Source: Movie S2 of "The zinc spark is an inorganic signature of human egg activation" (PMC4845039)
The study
The authors treat single human oocytes and eggs, donated by fertility patients, with agents that activate eggs, and image intracellular calcium and extracellular zinc live.

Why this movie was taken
It compares gametes at different meiotic stages from one participant (Pt017). Three panels, labelled left to right: an immature prophase I-arrested oocyte (GV, germinal vesicle-intact) and two mature metaphase II-arrested eggs (MII). Each was exposed to 20 µM Ca-ionomycin, a calcium ionophore, added to the opposite end of the drop just before imaging. The greyscale signal is FluoZin-3 (50 µM) in the Ca-free medium, a dye that reports zinc outside the cell; calcium was not imaged. Confocal with open pinhole, 37 °C. The first frame has small transmitted-light insets. One frame every 2 s, 100 frames (about 3.3 min). Each panel has its own clock (min:s): 02:18–05:36, 00:06–03:24 and 02:06–05:24; what time zero marks is not stated. No scale bar.

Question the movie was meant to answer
Does the extracellular zinc signal around each gamete change after Ca-ionomycin, and does this differ between GV and MII stages?

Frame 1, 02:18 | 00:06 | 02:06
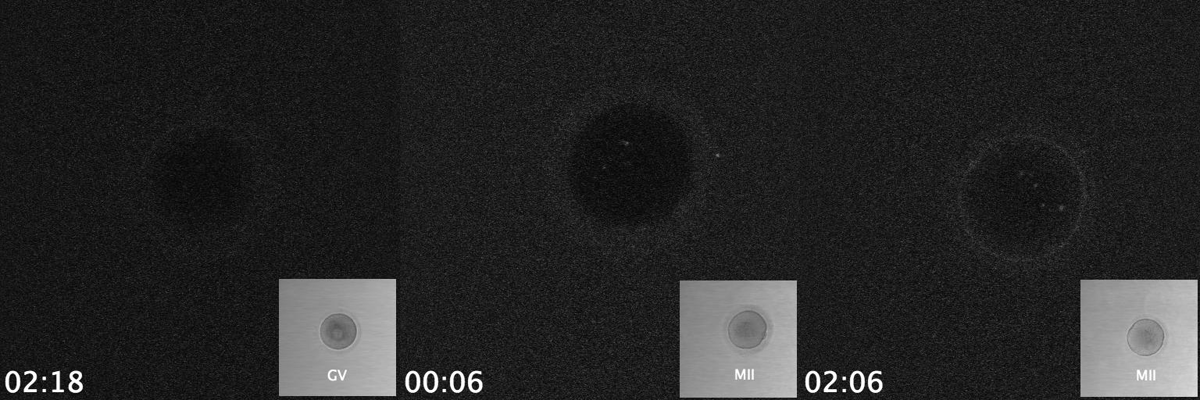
Each panel holds a single human gamete inside its zona pellucida: one oocyte arrested in prophase I with its germinal vesicle intact, and two eggs arrested at metaphase II. In mouse, oocytes take up zinc as they mature and keep much of it in vesicles under the plasma membrane. At fertilization, sperm PLCζ triggers calcium release from the ER, and calcium-driven exocytosis expels zinc as "zinc sparks". The fall in internal zinc helps the egg leave metaphase II, partly by relieving EMI2, which holds the anaphase-promoting complex in check.

Ca-ionomycin bypasses the sperm. It comes loaded with calcium and can carry it into the egg even in Ca-free medium (PMC4796984), probably releasing internal stores as well, so the test is whether each stage has both a releasable zinc pool and the machinery to secrete it.

All three gametes look quiet. FluoZin-3 fills the medium only dimly, and each cell appears as a darker disc, as expected if the dye stays outside. The third egg has a thin, faint rim, perhaps dye or zinc held at the zona or perivitelline space; early release cannot be excluded from one frame, since ionomycin is already diffusing across the drop. The few puncta over the MII eggs are of unknown origin. No panel shows a spreading zinc halo.

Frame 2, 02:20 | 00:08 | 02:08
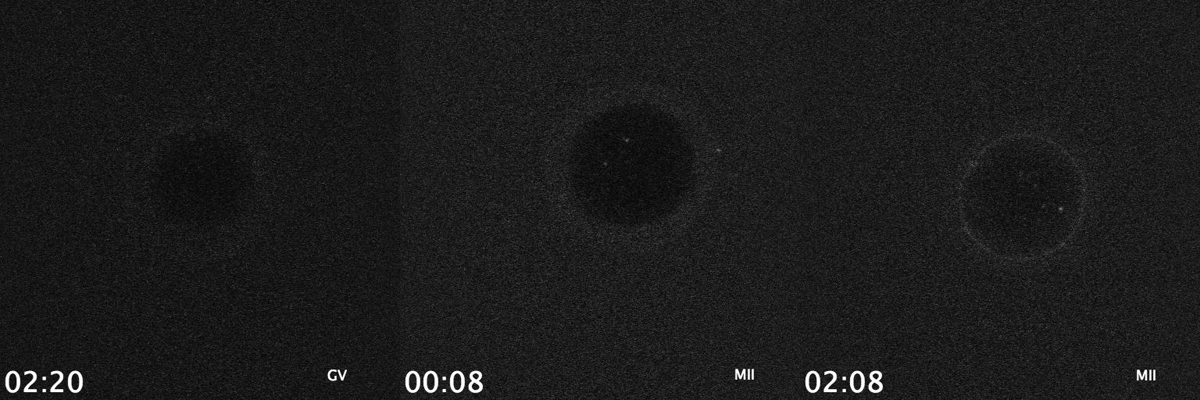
None of the three gametes shows a detectable zinc release over these 2 s. FluoZin-3 stays about as dim around the GV oocyte and both MII eggs as before, with differences no larger than frame-to-frame noise. Probably ionomycin has not yet built up enough at the cells to trigger secretion, or calcium is already rising and exocytosis has not followed; with no calcium dye, the movie cannot separate these.

The third egg keeps its thin rim, so the rim is a real feature, but it neither clearly strengthens nor spreads. Zinc-bound dye in free solution should diffuse tens of micrometres in 2 s, so a burst would probably have blurred outward into a halo. A steady, narrow rim fits dye or zinc held at the zona or egg surface better, though a slow leak remains possible. The puncta over the MII eggs stay roughly in place and only flicker, so they are not evidence of individual secretion events.

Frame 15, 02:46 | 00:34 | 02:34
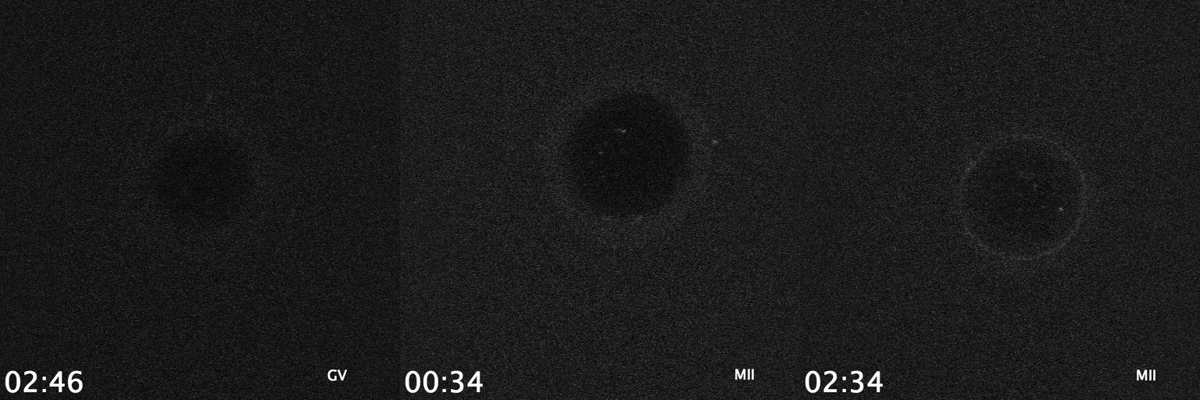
None of the three gametes has released detectable zinc after a further 26 s. FluoZin-3 stays at baseline around the GV oocyte and both MII eggs, with no halo growing outward and no lasting rise in the medium, so this stretch does not yet separate the stages. The delay probably includes ionomycin crossing the drop, entering membranes and raising calcium enough for vesicles to fuse, but the movie shows none of these steps.

The first MII egg drifts slightly, perhaps in residual flow after the addition. Its puncta move with it, including one just outside the egg, which suggests they are attached to the egg or its zona, although flow carrying everything together would look similar. This egg also has a broad, very faint surrounding band that does not strengthen, probably dye in or on the zona. The third egg's narrow rim is likewise steady, which further weakens the idea of an ongoing burst there.

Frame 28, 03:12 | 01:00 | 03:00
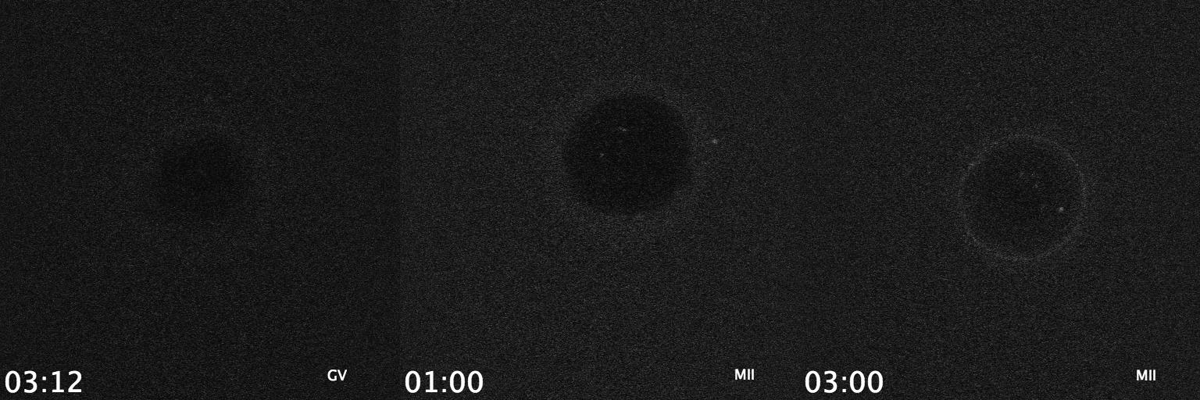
All three gametes still hold back any detectable zinc, now 54 s into the recording. FluoZin-3 stays at baseline around the GV oocyte and both MII eggs, and the small changes in the third egg's rim and the first MII egg's faint band are no larger than the flicker between frames. The silence still does not separate the stages, because the mature eggs are as quiet as the immature one.

The first MII egg has stopped drifting, and its puncta, including the one just outside it, keep their places relative to the egg. With the flow apparently settled, a free particle would be expected to wander, so that outer punctum is more likely attached to the zona. Ionomycin now probably reaches the cells largely by diffusion, which could prolong the delay. Alternatively, calcium may already have risen without triggering secretion, or zinc release may be below what the dye can resolve.

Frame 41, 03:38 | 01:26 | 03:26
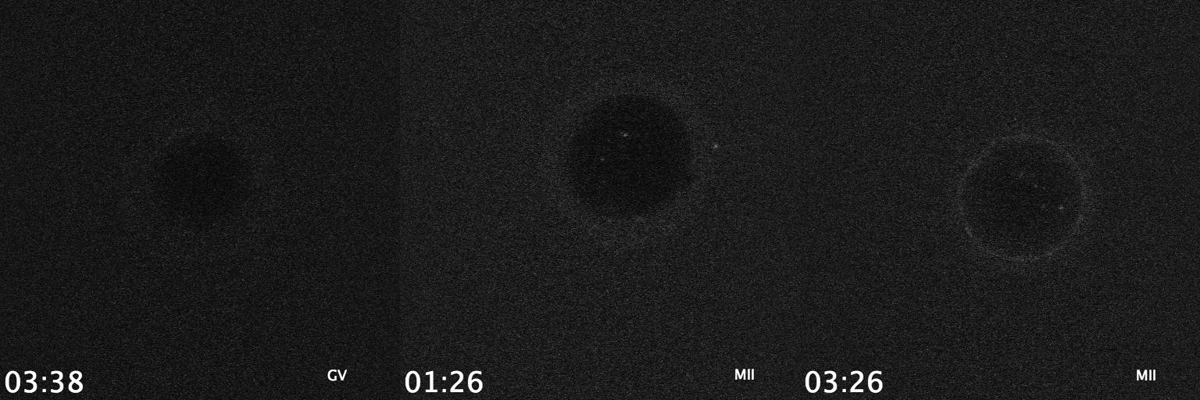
None of the three gametes has released detectable zinc by 80 s into the recording. FluoZin-3 stays at baseline around the GV oocyte and both MII eggs, and the first MII egg's faint band and the third egg's narrow rim only flicker, so meiotic stage still makes no visible difference. All three cells remain darker than the medium, which suggests that their plasma membranes still exclude the dye and that ionomycin has not made them grossly leaky. Any later zinc rise would therefore be easier to read as secretion than as lysis.

After its pause, the first MII egg creeps back a few micrometres the way it came, and its puncta, including the outer one, shift with it. That keeps attachment to the zona plausible, but weak flow carrying everything together is again possible. The continued quiet probably still reflects slow ionophore delivery, though calcium rising without detectable secretion cannot be excluded.

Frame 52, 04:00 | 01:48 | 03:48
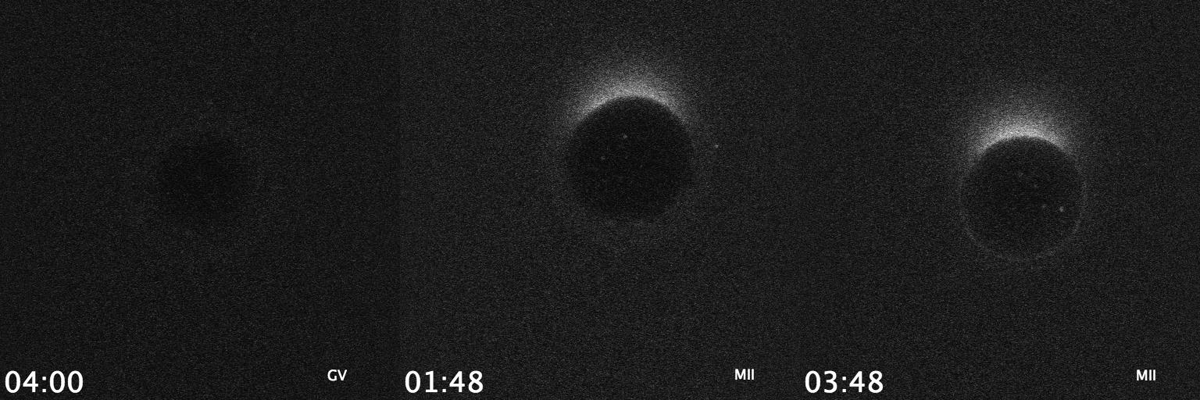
Both MII eggs have begun expelling zinc, while the GV oocyte stays silent. FluoZin-3 is brightest against one side of each egg and fades outward, as expected when secreted zinc diffuses from the surface. The burst rises within about 4 s: both eggs are essentially quiet at 01:44 and 03:44, apart from a possible faint glow over the third. Their interiors stay dark, favouring secretion over lysis, and their puncta do not brighten, so they do not mark the release sites.

The opposite sides of the eggs remain at baseline. Both bursts face the same way, so ionomycin probably reached that side first, raising calcium and triggering exocytosis locally. Uneven zinc vesicles, known in mouse eggs, could also contribute, but would need similar orientations.

The matched onset despite different clocks suggests that the clips were aligned to release. My earlier readings of the quiet period as a measured ionomycin delay were therefore unsafe. The GV silence could reflect too little releasable zinc, immature calcium or secretory machinery, or ionophore delivery.

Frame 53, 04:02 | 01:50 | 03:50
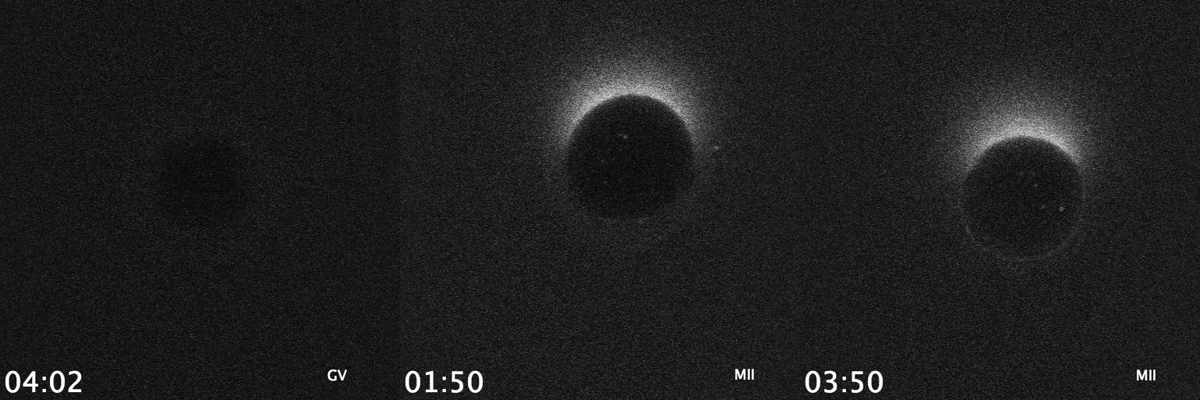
Both MII eggs are still surrounded by expelled zinc, which now reaches farther out and down their flanks, while the GV oocyte remains silent. In the first egg, the zinc signal stays at least as bright against the leading surface as it spreads. Diffusion alone should dilute that peak within 2 s, so the egg is probably still secreting. In the third egg, the halo widens without a clear gain at its crest, which could mean that release there is already slowing.

Exocytosis may be advancing around the cortex behind a calcium rise or the arriving ionophore. However, dye-bound zinc can diffuse tens of micrometres in 2 s, so spillover from the first release site could also light the flanks. The far sides still show no clear rise, so release over the whole surface is not evident. Both interiors remain dark, still favouring secretion over gross membrane rupture.

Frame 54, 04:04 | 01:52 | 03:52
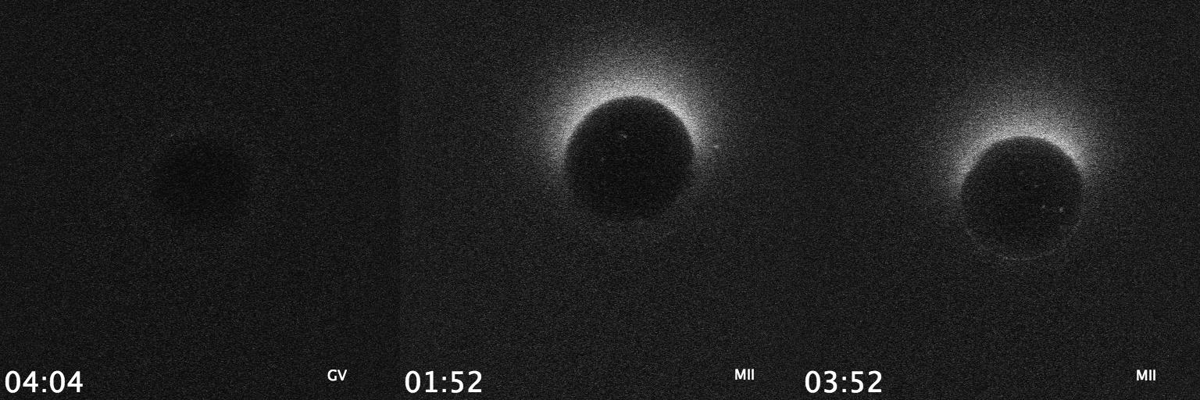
Zinc secretion is probably moving around the cortex of both MII eggs rather than ending where it began. In the first egg, FluoZin-3 brightens along the flanks and now hugs the surface almost to the equator, while the crest, where release started, gains little. In the third egg the crest seems to fade slightly as the shoulders sharpen. Zinc merely spilling from the crest should leave a broad, weaker glow on the flanks, so these surface-hugging gains favour the advancing-exocytosis reading over spillover alone, and fit the earlier hint that the third egg's first site is slowing.

A calcium wave crossing the egg, or ionomycin reaching successive parts of the membrane, could drive this advance; without a calcium signal the movie cannot tell which. The far sides still show no clear rise, and both interiors stay dark. The GV oocyte remains silent, so the stage difference holds for now.

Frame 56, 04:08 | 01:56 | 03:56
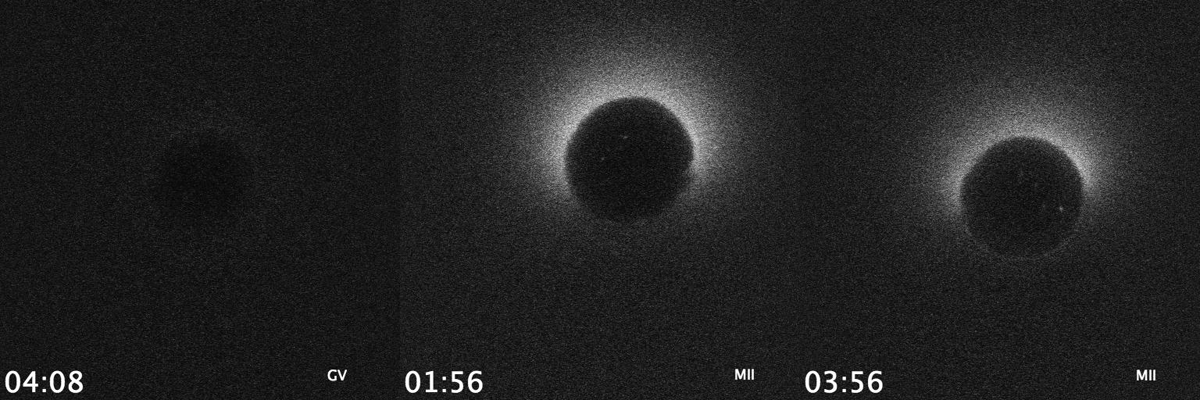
Both MII eggs have kept expelling zinc for another 4 s, with the strongest FluoZin-3 signal now on their flanks. In the first egg the surface-hugging signal reaches the equator and slightly beyond, while the crest dims a little. In the third, one shoulder clearly outshines the crest and the other nearly matches it. This again favours exocytosis advancing around the cortex as the first site tapers off, since diffusion from the crest alone should leave the flanks dimmer.

Meanwhile, earlier zinc spreads outward as a wider, softer halo. The far poles are bordered by only a slight, diffuse brightening, which spillover could explain. The third egg's far-side rim hardly changes, so release has not reached it.

A small dim notch at the first egg's flank is probably its polar body silhouetted against zinc-bound dye: a small body sits at the same place in the opening transmitted-light image.

The GV oocyte has just begun to release zinc too. From about 04:06 a very faint rise borders its same-facing side, only a few percent as bright as the MII bursts. Immaturity therefore reduces the release without abolishing it. All three interiors stay dark.

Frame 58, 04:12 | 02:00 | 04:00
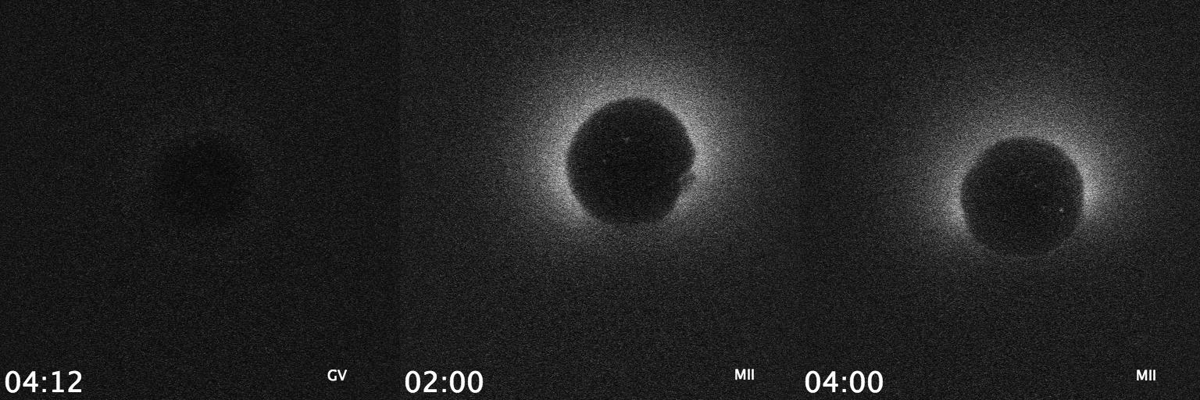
Both MII eggs are extending zinc secretion into their far hemispheres as the first-releasing side winds down. In the first egg, FluoZin-3 now brightens tightly against both lower flanks, well past the equator, while the crest dims. The third egg follows the same pattern, most clearly on one lower flank. New zinc rising at the surface while the original source fades strengthens the case for an advancing band of exocytosis over spillover. Assuming an egg about 110 µm across, the first egg's band has moved at roughly 10 µm/s, plausible for a calcium wave, but arriving ionophore could also set this pace. The far poles still show only weak, diffuse signal.

The first egg's notch now looks like a small, separate dark body with zinc-bound dye around it. This supports the polar body reading: the structure is probably being revealed by the spreading signal, not newly extruded.

The GV oocyte's much fainter release grows and reaches both shoulders, leaving its far side at baseline, so it too seems to start facing the same way and spread. Its interior stays dark, like those of the eggs.

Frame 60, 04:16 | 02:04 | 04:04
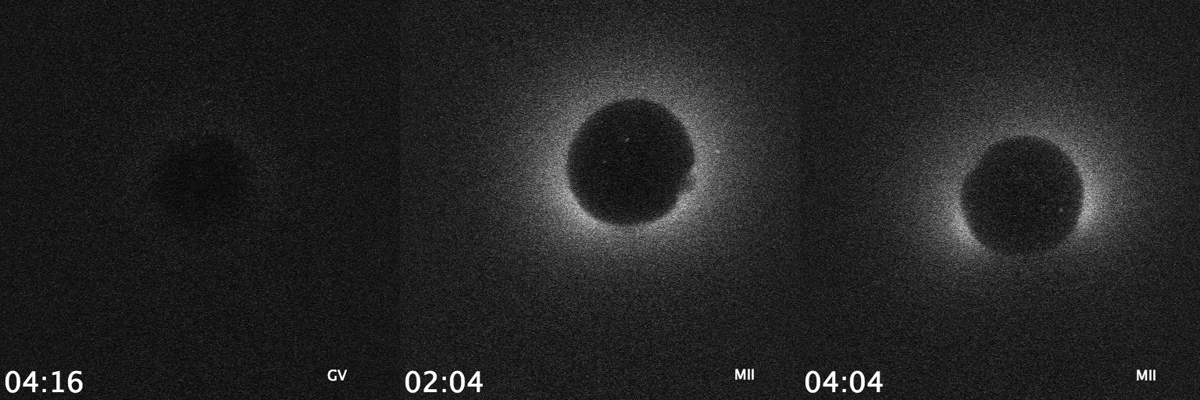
The first MII egg has now carried zinc secretion around to its far pole. FluoZin-3 brightens tightly against the last quiet stretch of its surface and outshines the fading crest. Spillover from a weaker, distant source could not do this, so the far cortex must be secreting too, about 16–20 s after onset. This fits the roughly 10 µm/s estimate along the cortex, but ionophore diffusing past the egg could take similarly long, so the driver remains unresolved.

The third egg lags: both lower flanks strengthen while its far pole is only weakly lit. Its crest keeps dimming, suggesting that each patch of cortex empties its readily releasable zinc within seconds.

Mouse MII eggs have a vesicle-poor cortex over the spindle. No large silent sector is evident in the first egg, though open-pinhole blur could hide one.

The GV oocyte's faint zinc signal has reached its flanks, while its far side stays near baseline. It is advancing in the same order as in the eggs, which makes a drifting background an unlikely explanation. All interiors stay dark.

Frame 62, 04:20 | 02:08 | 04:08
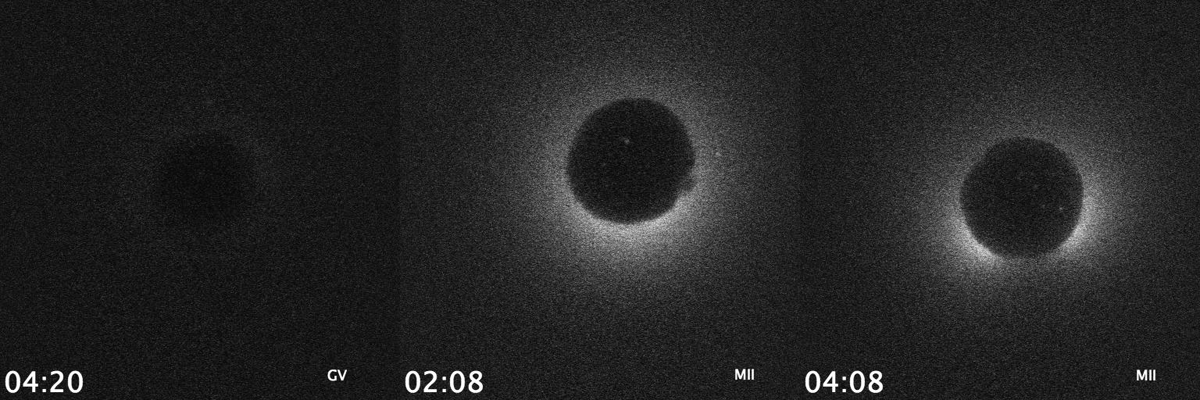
The zinc-secreting bands have met at the far pole of the first MII egg. FluoZin-3 is now brightest there, in a broad cap, while the flanks and the original release side fade. The far pole reached about half of this strength at 02:04, some 17 s after the crest had done so, which gives about 10 µm/s along the cortex, assuming a 110 µm egg.

The third egg trails by several seconds. Its two bright patches slide toward the far pole and strengthen, one more than the other, but have not closed the gap.

Convergence opposite the starting point is what a travelling calcium wave would produce, though ionophore sweeping past would do the same. The wide halo around each egg is probably zinc released earlier, diluting outward.

The GV oocyte's weak release also moves on: its flanks are now as bright as its crest and one lower flank is starting to rise, while the rest of the far side lags. All interiors stay dark.

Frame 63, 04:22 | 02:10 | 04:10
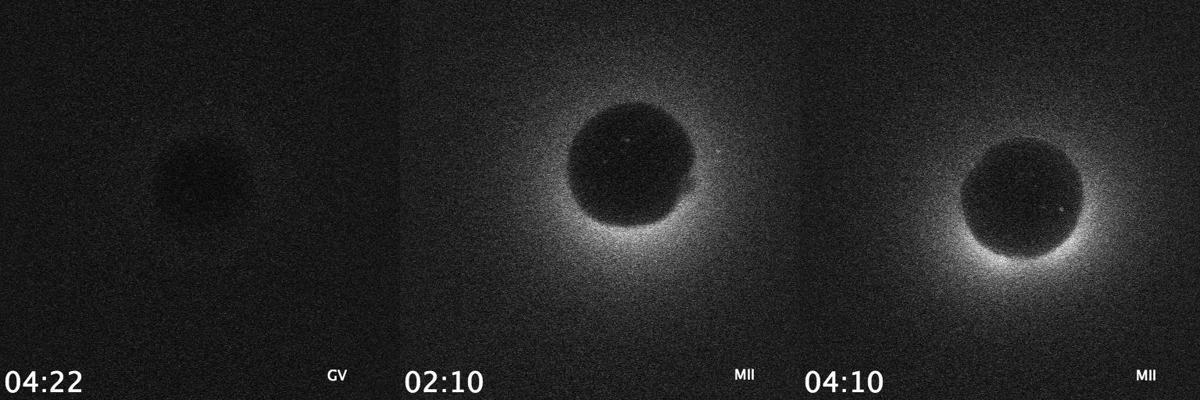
The third MII egg has now almost closed its ring of zinc secretion, about 5 s behind the first in these matched clips. Its two bright patches slide some 15° closer to the far pole, and FluoZin-3 now brightens across the gap, leaving only a slightly dimmer stretch between them. Assuming a 110 µm egg, the patches moved roughly 7–8 µm/s, somewhat slower than the first egg's average pace. Speeds this alike in two eggs fit a regenerative calcium wave, but an ionophore front passing both at similar rates could match this too.

The first egg keeps its far-pole cap, which looks broad and slightly softer rather than stronger, suggesting that secretion there is near its peak or starting to fall. The egg shifts slightly, and its probable polar body and cap move with it.

Both eggs still exclude the dye. The GV oocyte's weak zinc signal is slightly stronger on its lower flanks, with its far pole still the dimmest part.

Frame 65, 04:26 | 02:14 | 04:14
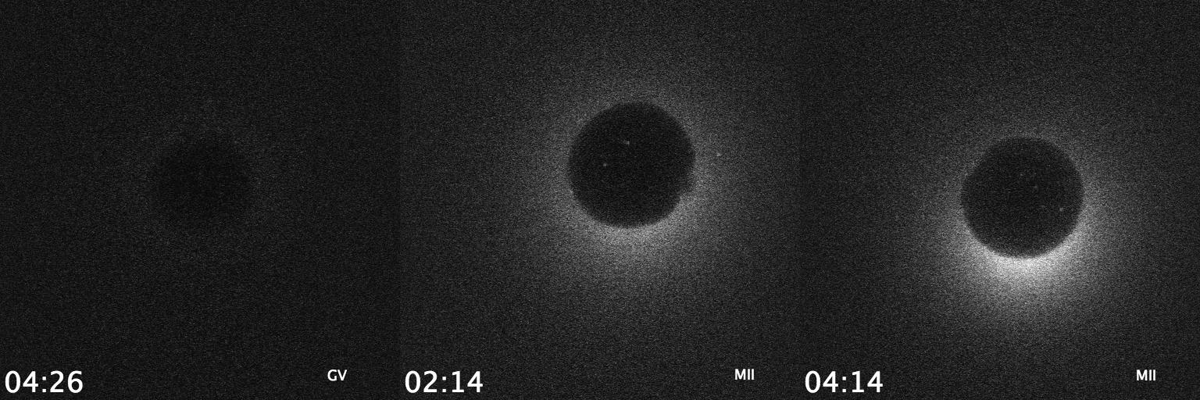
The third MII egg has now finished its sweep of zinc secretion: its two bands merge at the far pole by 04:12, and FluoZin-3 peaks there in a single bright cap. That peak need not mean the pole holds more zinc, because a ring of exocytosis closing on a pole concentrates its output in a small region. By 04:14 the cap is softer and broader, so diffusion is probably beginning to outpace release. From half-rise at the crest to half-rise at the far pole, the sweep took about 23 s, or about 7 µm/s assuming a 110 µm egg.

The first egg is winding down. Its far-pole signal fades steadily against the surface while a wide halo remains, and no new site lights up, as expected if the releasable zinc is spent or calcium has fallen.

The GV oocyte's faint release is now beginning to show at its far pole, while its flanks hold steady. It thus appears to travel around the cell like the MII bursts, at a few percent of their brightness. All interiors stay dark.

